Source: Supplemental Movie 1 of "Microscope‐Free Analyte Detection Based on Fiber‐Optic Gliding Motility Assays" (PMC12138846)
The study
The authors coat the flat, polished tip of a 200 µm optical fiber with kinesin-1 motors, which propel fluorescent microtubules when ATP is present. They test whether the fluorescence returning through the fiber can report analytes in solution. This is a cell-free assay (porcine brain tubulin, Drosophila kinesin-1).

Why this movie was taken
To view the fiber tip directly under a microscope, with excitation light arriving through the fiber. The bright disc is the fiber tip. If the colours follow the paper's scheme, magenta is the control Alexa647 microtubules and cyan is biotinylated TAMRA microtubules. The analyte is probably 1 µM Neutravidin, a 60 kDa biotin-binding protein with four binding sites; this is inferred, not printed. Single merged panel; printed text reads 90x sped up, 30 minutes total. Scale bar 20 µm.

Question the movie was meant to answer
How do the number, arrangement and movement of microtubules in each colour on the fiber tip compare over time?

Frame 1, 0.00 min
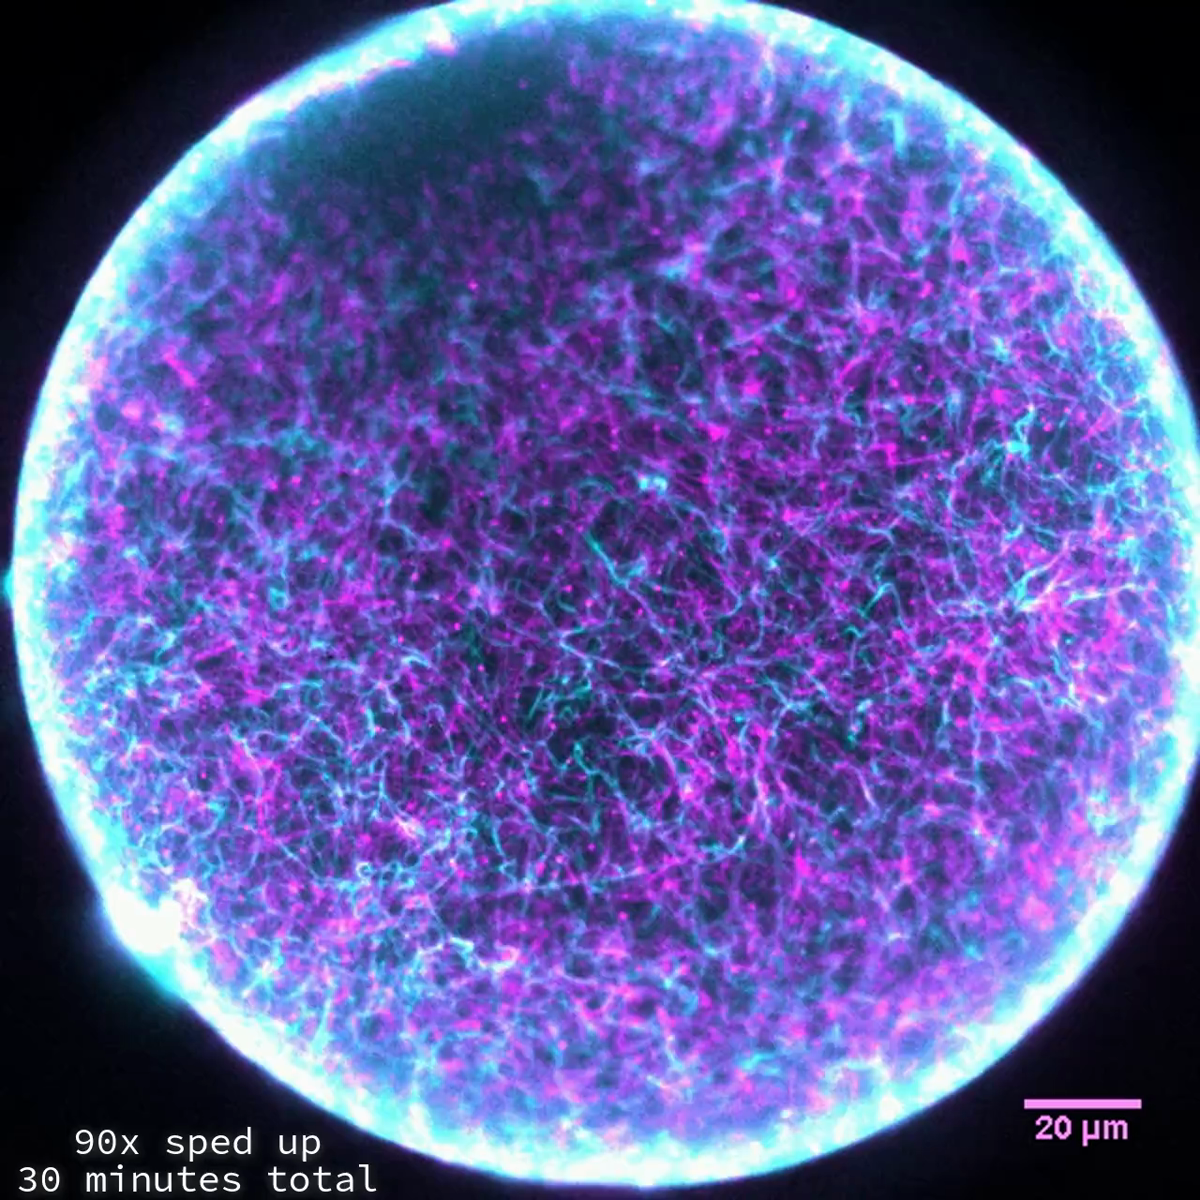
The system is a gliding carpet rebuilt from two purified proteins: kinesin-1 motors fixed to the fiber tip and stabilised microtubules lying on top. Each kinesin normally hydrolyses ATP to step toward a microtubule's plus end; because the motor is anchored, the filament slides instead, minus end leading, and many motors share each filament. If the paper's scheme applies, two populations share this surface: plain Alexa647 microtubules as internal control, and biotinylated TAMRA microtubules as sensor. Neutravidin, the probable analyte, can act on the sensor in two ways. In related assays, analyte bound along the lattice is a roadblock that slows kinesin and therefore gliding (PMC12100704); with four binding sites it could also bridge biotins on neighbouring filaments, so collisions become lasting links. The control should reveal general failure, such as ATP loss or motor damage.

At the start, both populations densely cover most of the tip, confirming that the motor coating captures them. TAMRA filaments form many curved, branching strands, some thick and bright enough to suggest bundles, while Alexa647 appears as a finer mesh with short pieces and puncta. Crosslinking may therefore have begun, though crowding and overlap could look similar. One patch near the edge has few resolved filaments, possibly from poor motor coating or defocus. The intense rim may combine accumulated microtubules with stray excitation light, so it is a poor measure of binding. Gliding cannot be judged from one frame.

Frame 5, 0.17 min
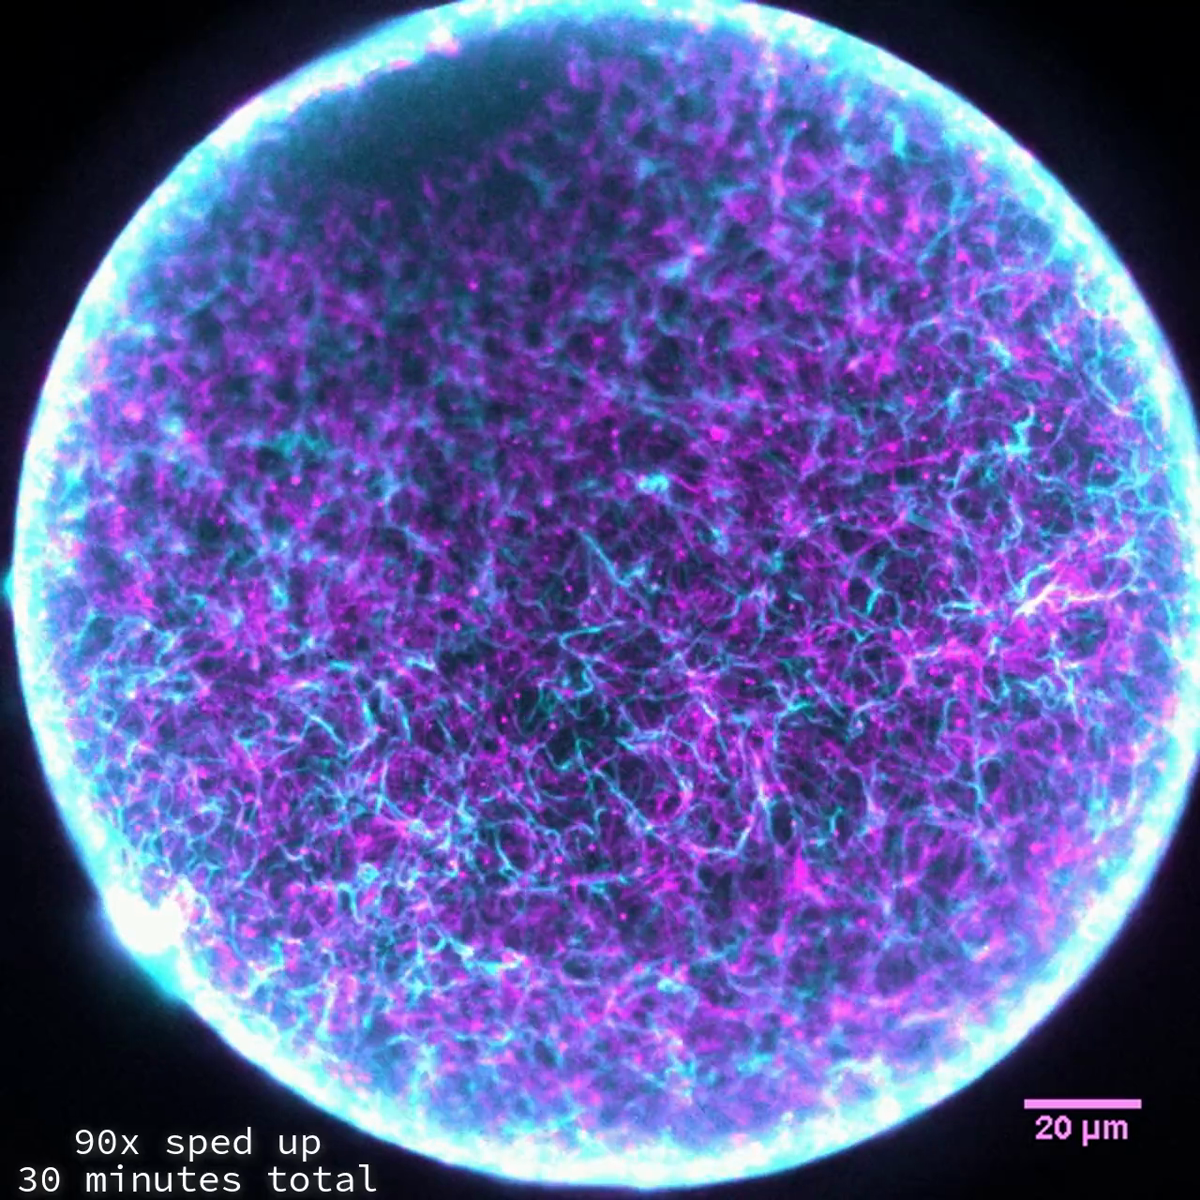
The two filament populations are already behaving differently: over ten seconds several TAMRA structures stay put, including the central clump and a kinked strand just below it, while fine Alexa647 strands largely rearrange between them. Drosophila kinesin-1 typically moves filaments at 0.9–1 µm/s (PMC3108588), so a freely gliding filament could have travelled almost 10 µm in this time. Motors are therefore probably active, and these TAMRA strands are held or strongly slowed. Neutravidin could do this by blocking motors along the biotinylated lattice or by bridging filaments into a network that pulls against itself; dense entanglement or sticking to damaged motors could also hold them.

The TAMRA mesh looks slightly coarser, with some strands drawn into thicker cords around rounded gaps, as expected if motors pull slack strands together, although sharper focus may exaggerate this. Alexa647 filaments line some gaps too, so the control may be obstructed by the sensor network without being linked itself.

The sparse patch near the edge stays poorly populated, favouring few working motors there, but defocus remains possible.

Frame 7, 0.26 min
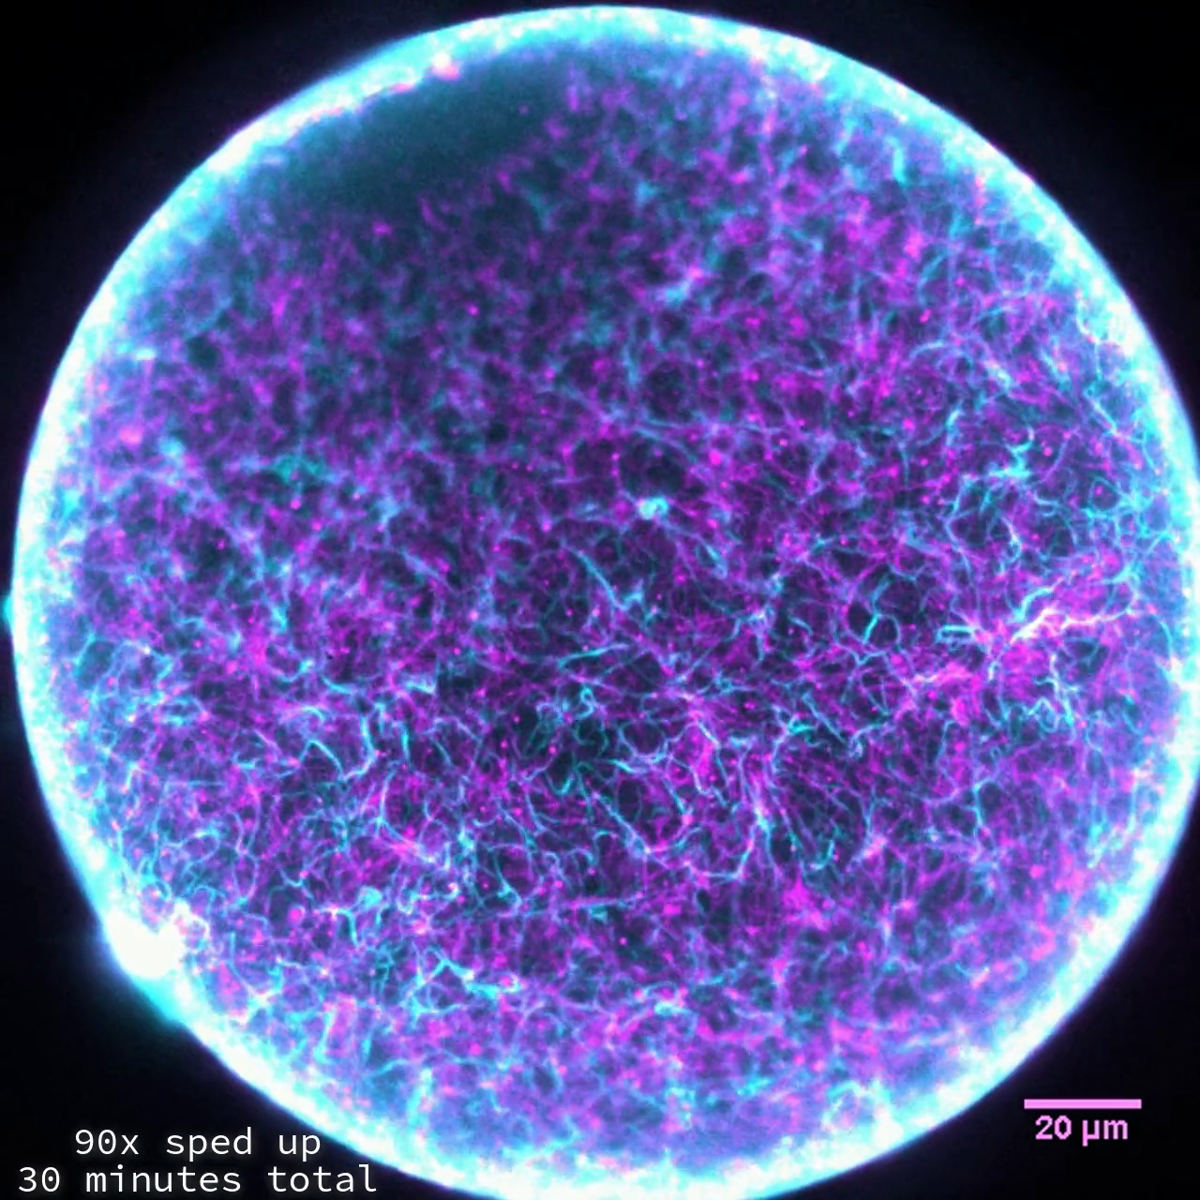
The network keeps its framework over these five seconds, long enough for a freely gliding filament to travel a few micrometres. The main TAMRA bundles, the central clump and the kinked strand keep their places relative to one another; the whole fiber moves by about 4 µm, which is not gliding. Between these anchors, slack TAMRA strands bend: a small hook forms just below the kinked strand, and a strand curves around one gap near the thick bundle. Motors still pushing on filaments that are held somewhere, by Neutravidin links, blocked motors or entanglement, could bend them this way with little net transport.

Alexa647 filaments remain abundant, their fine mesh still shifting, with no obvious mass detachment. However, several Alexa647 puncta also stay put beside the TAMRA landmarks, probably as stuck fragments or aggregates. Holding is therefore not exclusive to the sensor, and crowding or inactive motors may add to any effect of Neutravidin.

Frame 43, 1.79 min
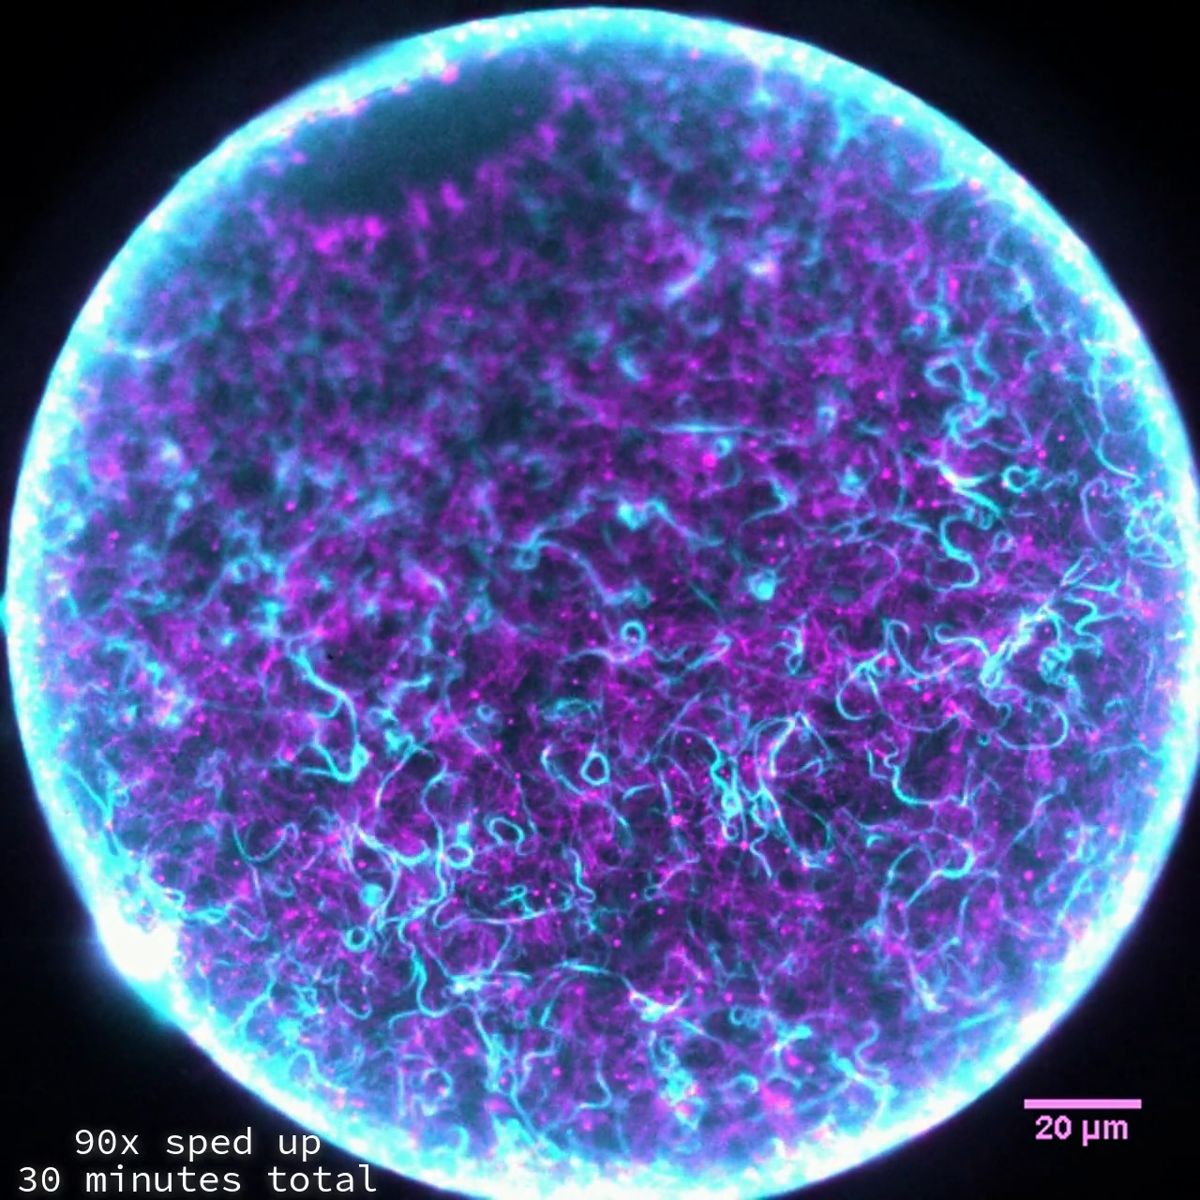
The two populations are now separating: TAMRA filaments gather from the shared mesh into discrete, thicker cords that hook and coil, while Alexa647 filaments stay a fine, rearranging mesh between them. From the first half minute the TAMRA pattern changes far less over five seconds than the Alexa647 mesh does, so the sensor filaments are probably slowed as well as gathered, as expected from Neutravidin roadblocks, crosslinks or both. The thick bundle near the edge, once mixed, is now a mostly TAMRA tangle. This selectivity argues against general crowding or ATP loss.

Below the centre, one TAMRA strand bends into an arc at about 1 minute, then a hook, and by 1.5 minutes closes into a ring about 5 µm across that persists. In other kinesin-1 assays, a filament whose leading tip is stuck buckles and spirals around that point (PMC9719553), so motors pushing against a held tip could do the bending here, and biotin links could then keep the ring closed. Coiling would trade transport for local rotation, but rotation cannot be seen.

Along the bare patch, Alexa647 tufts begin to collect, the first sign that control filaments accumulate at its border.

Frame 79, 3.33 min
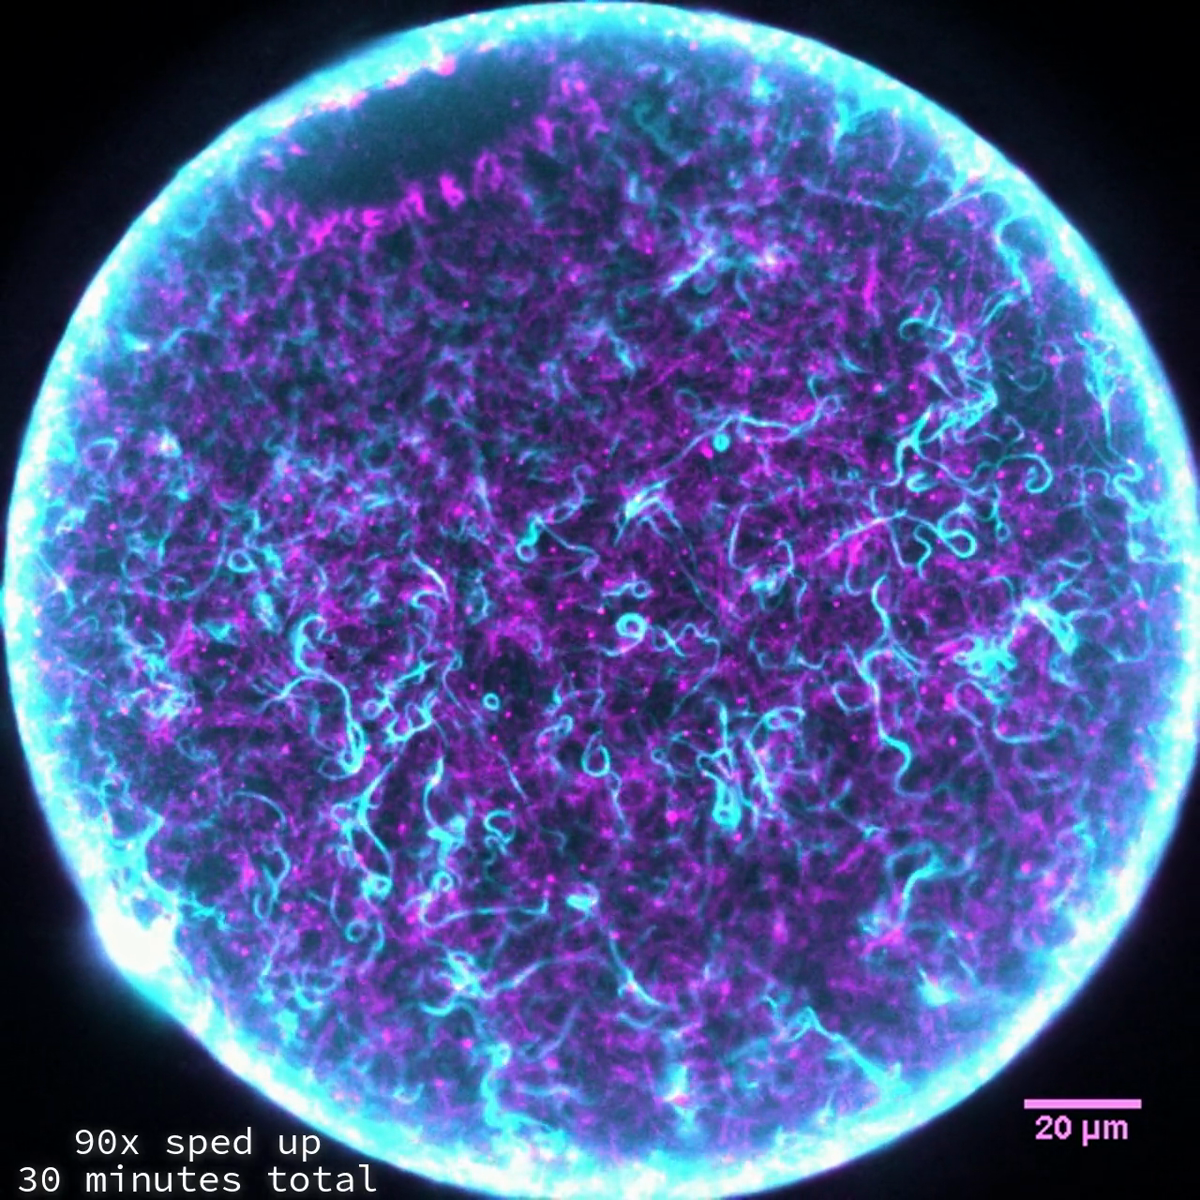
The TAMRA network is now condensing locally: linked filaments merge into longer cords or wind into compact coils, rather than spreading into one sheet. The mixed tangle near the edge draws into a dense clump, while loose strands to its inner side join into one long, sinuous cord. Nearby, a hook curls into a new loop. The ring just beside the centre stays put and gains a thicker wall, so it is probably winding in more filament, perhaps from the wavy strand beside it. Motor pulling plus Neutravidin-biotin bonds would explain this ratchet, since each contact adds links that are rarely undone.

Alexa647 filaments still rearrange as a fine mesh without coiling, so motors and ATP remain active and the difference favours crosslinking. Focus shifts toward the sparse patch, softening the opposite side, so apparent thinning there is not filament loss. The patch stays empty inside a now sharper Alexa647 border, which favours missing motors or damaged surface over simple defocus.

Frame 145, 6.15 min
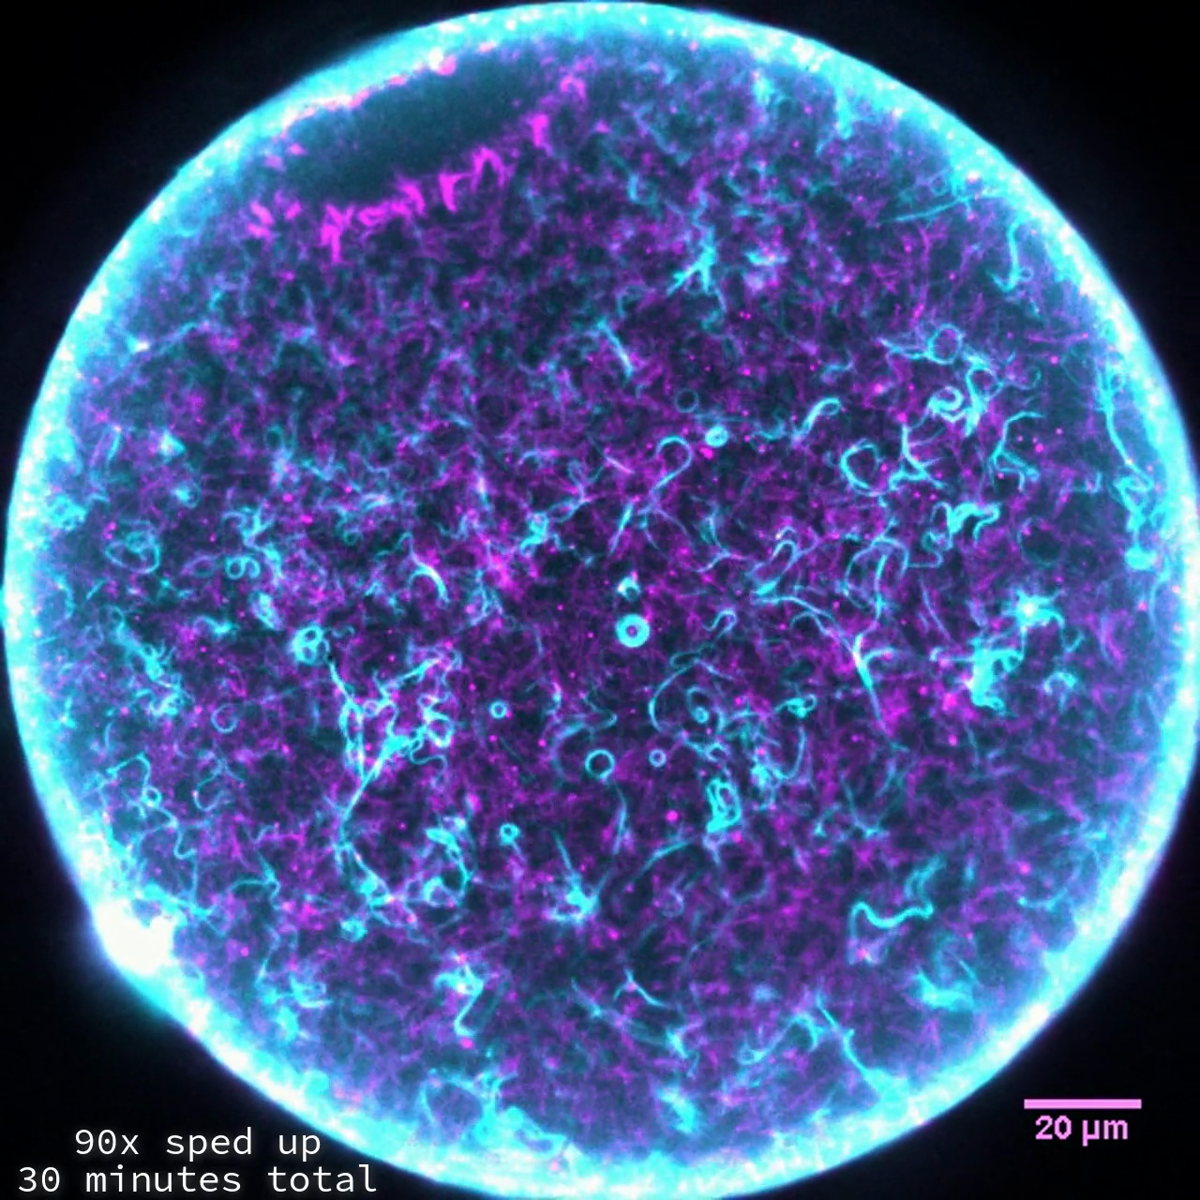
The crosslinked TAMRA filaments are now splitting into two fates: free strands wind into closed rings, while strands joined to several others become taut, branched knots. Beside the centre, the wavy strand next to the ring disappears as the ring becomes a smooth, thick annulus, supporting the idea that it was wound in. Below it, an elongated loop rounds into a second ring early in the interval and then holds its size. Once a filament's ends are captured, probably by Neutravidin-biotin bonds, motors can only drive it around its own circumference, though rotation remains unresolved.

Where ends stay attached to neighbours, pulling works against the links. The long sinuous cord straightens into a forked junction, and a strand above the centre separates into two parts that retract or curl, so links or filaments can fail.

Alexa647 still forms a mesh, but its tufts thicken along the bare patch. Filaments probably pile up where motors end, so the control can also accumulate locally without biotin.

